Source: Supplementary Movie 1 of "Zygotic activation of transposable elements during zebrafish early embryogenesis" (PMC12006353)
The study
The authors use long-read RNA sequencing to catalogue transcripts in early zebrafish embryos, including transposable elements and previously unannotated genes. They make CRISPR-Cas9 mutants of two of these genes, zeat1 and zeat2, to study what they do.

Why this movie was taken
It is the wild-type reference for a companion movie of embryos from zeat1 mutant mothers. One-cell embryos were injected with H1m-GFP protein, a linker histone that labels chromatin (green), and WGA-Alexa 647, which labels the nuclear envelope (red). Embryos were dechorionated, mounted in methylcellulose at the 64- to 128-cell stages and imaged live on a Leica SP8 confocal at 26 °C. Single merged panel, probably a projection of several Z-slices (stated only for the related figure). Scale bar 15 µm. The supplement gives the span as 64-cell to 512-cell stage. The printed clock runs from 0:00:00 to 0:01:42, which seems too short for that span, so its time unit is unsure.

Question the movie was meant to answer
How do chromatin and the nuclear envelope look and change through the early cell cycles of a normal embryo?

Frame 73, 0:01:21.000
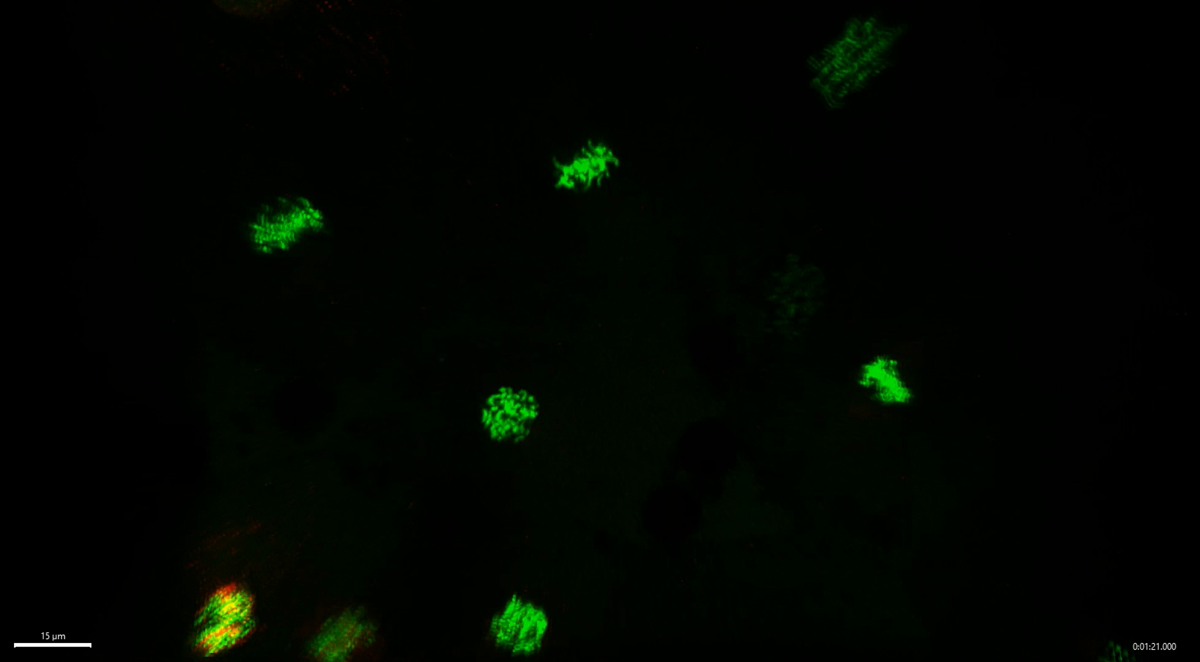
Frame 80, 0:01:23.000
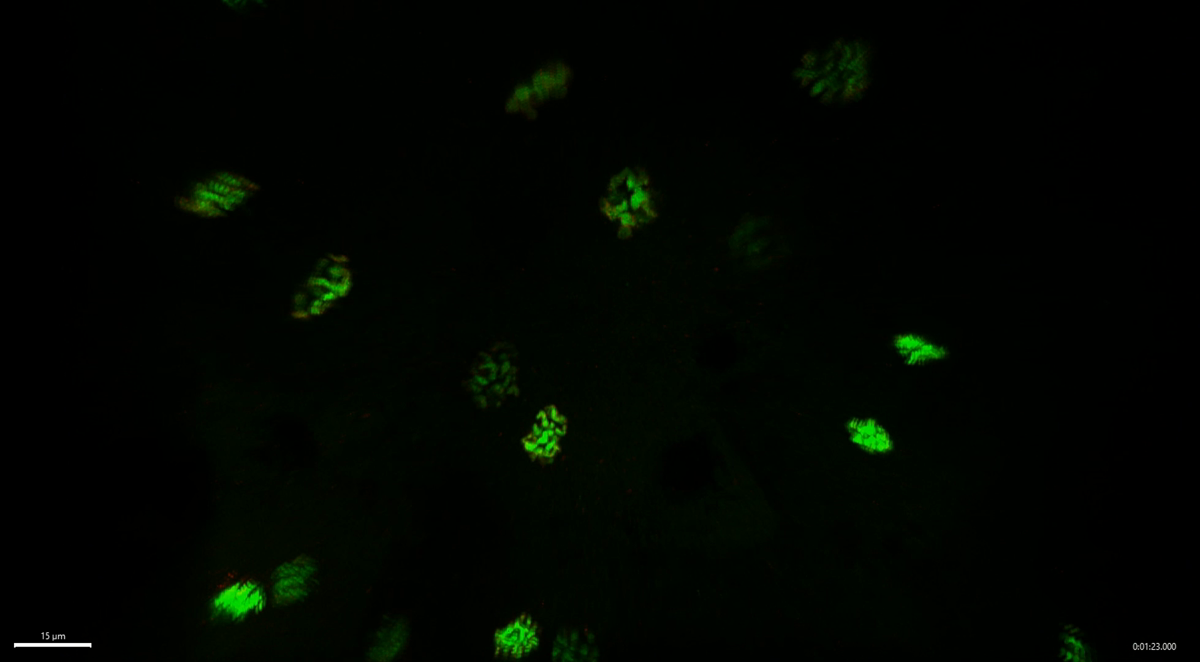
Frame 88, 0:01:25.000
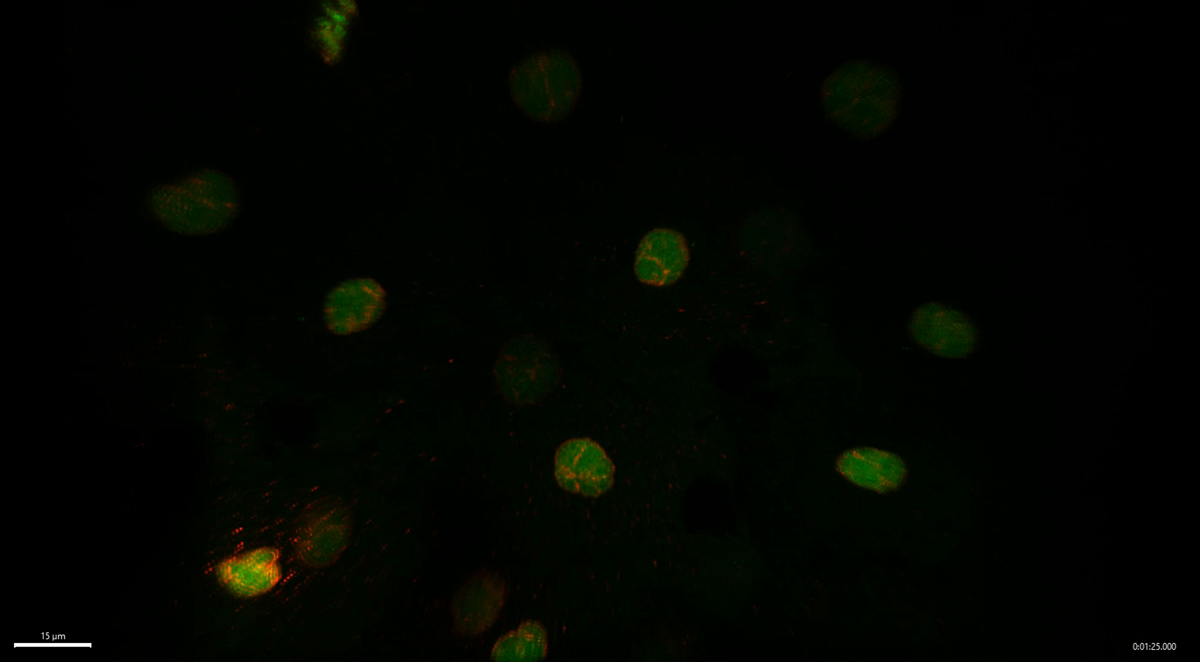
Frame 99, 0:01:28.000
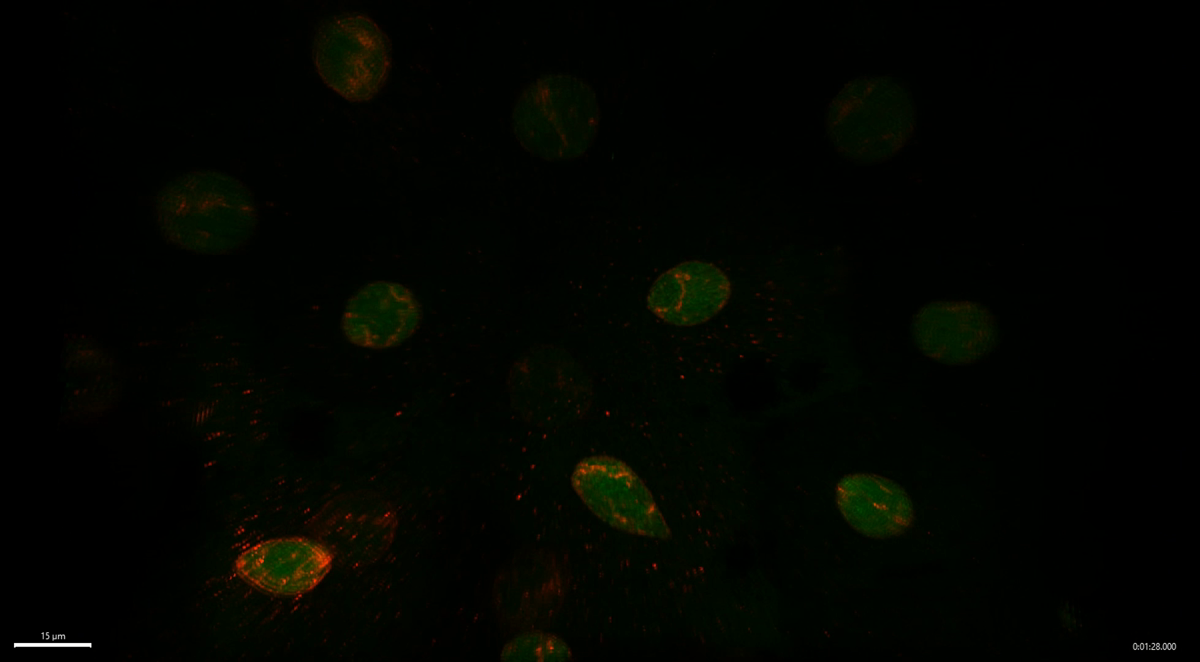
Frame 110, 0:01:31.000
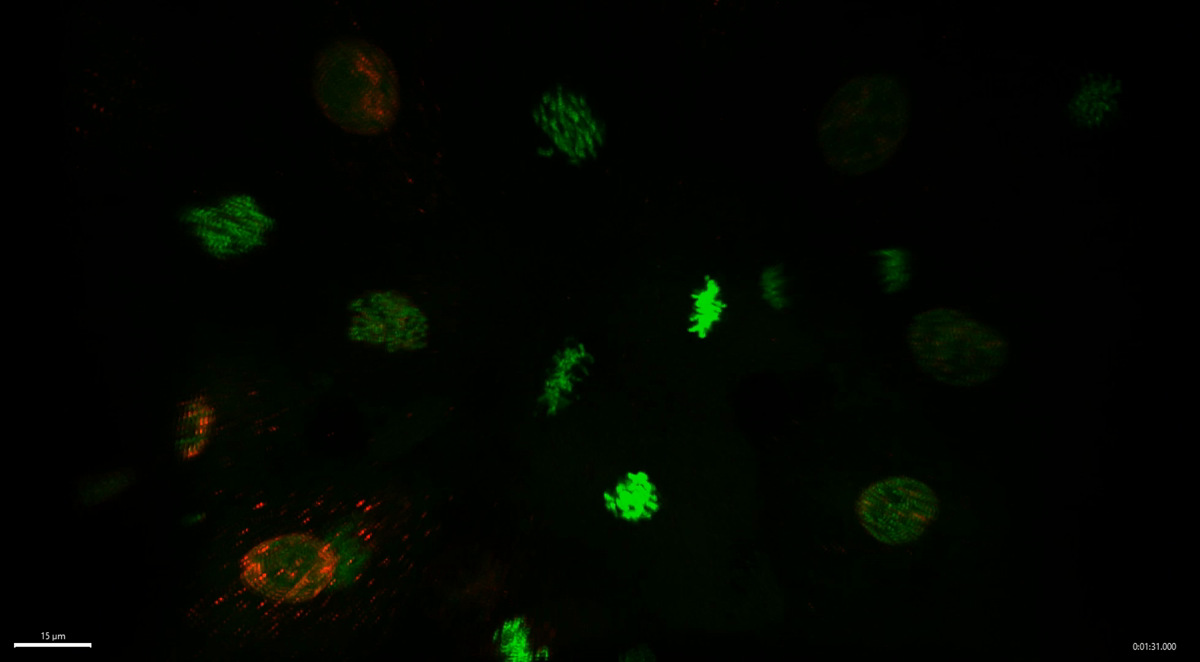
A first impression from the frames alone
The nuclei with the most WGA tend to be the last into mitosis, so the envelope probe may itself slow the cycle. In the frames, the lower-left nucleus is among the most WGA-rich and keeps envelope signal when neighbours are already plates (0:01:13, 0:01:21). It is still rimmed at 0:01:32, when the central cells are in anaphase, and its daughters are still in interphase at 0:01:42. The upper-left nucleus is also WGA-marked and later still. WGA is an established blocker of transport through nuclear pores. Unequal WGA inheritance could therefore slow import of replication or mitotic factors and so delay entry, and could also hinder pore or envelope remodelling and favour long-lived internal strands. This is inference. WGA brightness may simply report closeness to the objective, and cell position or size could set the lag. It matters because this movie is the wild-type baseline.

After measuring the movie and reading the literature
Brighter nuclei divide slightly later, not WGA-specifically
Bright nuclei in these zebrafish embryos tend weakly to enter mitosis late, but the histone label shows the same trend and the envelope label adds nothing beyond it, so the movies do not show that the envelope probe slows division.

Early zebrafish cells divide almost together, with small lags. The first reader saw that nuclei richest in WGA, which binds nuclear pores, entered mitosis last, and suggested that the probe slows them. The decisive tests, raw stacks and an embryo without WGA, cannot be run here, so cause is untested.

Both named nuclei are late (2 of 2). Among 14 nuclei followed through one wild-type cycle, the lower-left one is the brightest in WGA and loses its envelope at time point 31; the upper-left one, born late, follows at about 34.5; the other twelve go at 28 to 30. Their interphases last 10 and 12 time points, against 8.6.

The wider claim is weaker. Only 2 of the 4 brightest of these 14 enter later than the median, and WGA does not predict entry (rho 0.16, p 0.59). A bright central nucleus is among the first. This cycle alone would miss a moderate effect: power is 0.31 for a correlation of 0.4. The lower-left daughters still being in interphase at the end means little, since they are younger than the leaders were at entry.

Pooling five cycles from two embryos, 60 nucleus-cycles that share lineages, does show a tendency for WGA-bright nuclei to be late (0.36, p 0.006), and position in the field does not remove it. That counts for the observation. However, the chromatin label shows it at least as strongly (0.46). Once GFP is allowed for, WGA adds nothing (0.09, p 0.51), while GFP still predicts lateness given WGA (0.30, p 0.02). Without the one bright left lineage in each movie the WGA trend falls to 0.21, p 0.15. A trend shared by both colours points to depth or optics, or to superficial cells being both brighter and later, rather than to WGA at the pores. This is inference: a cell might also inherit more of both reagents, and in the wild type alone the residual is positive but not significant (0.29, p 0.20).

Nuclear swelling gives no clear sign of blocked import. The lower-left nucleus starts small, then grows from 990 to 4648 pixels and ends within the range of its neighbours.

Published work describes metasynchrony, pseudo-waves in cycles 8-9 and desynchronisation at cycle 10. The figures of the source paper that show this experiment, including Supplementary Fig. 19e and the response figures, contain no timing analysis.

Verdict: two late bright nuclei and a weak brightness trend, seen; a WGA-specific delay, not supported.

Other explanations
1. WGA dose itself slows each cell (about 7%). For: raw pooled rho 0.36, p 0.006; 0.77 and 0.74 in the two early cycles; b9 brightest with interphase 10 vs 8.6 tp and smaller just after birth; b11 second brightest and latest; literature says WGA disrupts pore function. Against: R given GFP 0.09; R/G 0.09; GFP the better predictor; b7 bright and first; b10 before presumed sister b9; main cycle 0.16.
2. Cells that inherited more of both injected reagents, or of H1m-GFP, are slower (about 5%). For: GFP vs NEBD 0.46, and 0.30 given R. Against: GFP brightness is equally set by depth and dilutes as nuclei swell; not separable here.
3. Superficial or edge cells are both brighter and later through cell type or size (about 10%). For: shared brightness trend, persistence after x,y. Against: depth and cell borders unmeasured.
4. Longer interphase lets more WGA accumulate (about 3%). Against: b9 is already bright at tp22-23.
5. Lag itself an artefact of display or focus: rejected; condensation is read in the green channel too, over separate acquisitions.

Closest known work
Nearest: PMC13680386 (opened). Same: zebrafish cells are metasynchronous in cycles 7-9, with pseudo-waves in cycles 8-9 and loss of synchrony at cycle 10, so neighbour lags at these stages need no probe. Differs: fixed embryos, inferred phase, no WGA test.
PMC5710917 (opened): states that WGA inhibits nuclear RNA export and protein shuttling through POM121; cervical carcinoma cells, no embryo timing.
PMC6560201 (opening of abstract only): WGA on zebrafish embryos and liver cells, apoptosis; not envelope labelling or cleavage timing.
PMC12006353 (source, opened): no such analysis.
No paper found correlating injected WGA per cell with cleavage timing. What is left as new: only a weak brightness-lateness trend, shared by both labels, in two embryos.

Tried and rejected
Whole-field segmentation merged the lower-left nucleus with its halo, so NEBD was read by hand, not blind to brightness. A local threshold mixed b10 with b9; fixed discs of two radii, with b10 also left out, gave the same main-cycle result. Fractional cycle-A timing made the ratio significant (0.76, p 0.03); whole-frame timing did not (0.59, p 0.12); both reported. 'Position alone explains it' was rejected as too strong. My first version said brightness was unrelated to timing; pooling five cycles shows a weak raw trend, and the GFP test shows it is not specific to WGA. R/G given x,y turned negative (-0.27, p 0.04), which I do not interpret, because the ratio is unstable in dim nuclei. Mutant NEBD times are rough because fragments condense gradually.

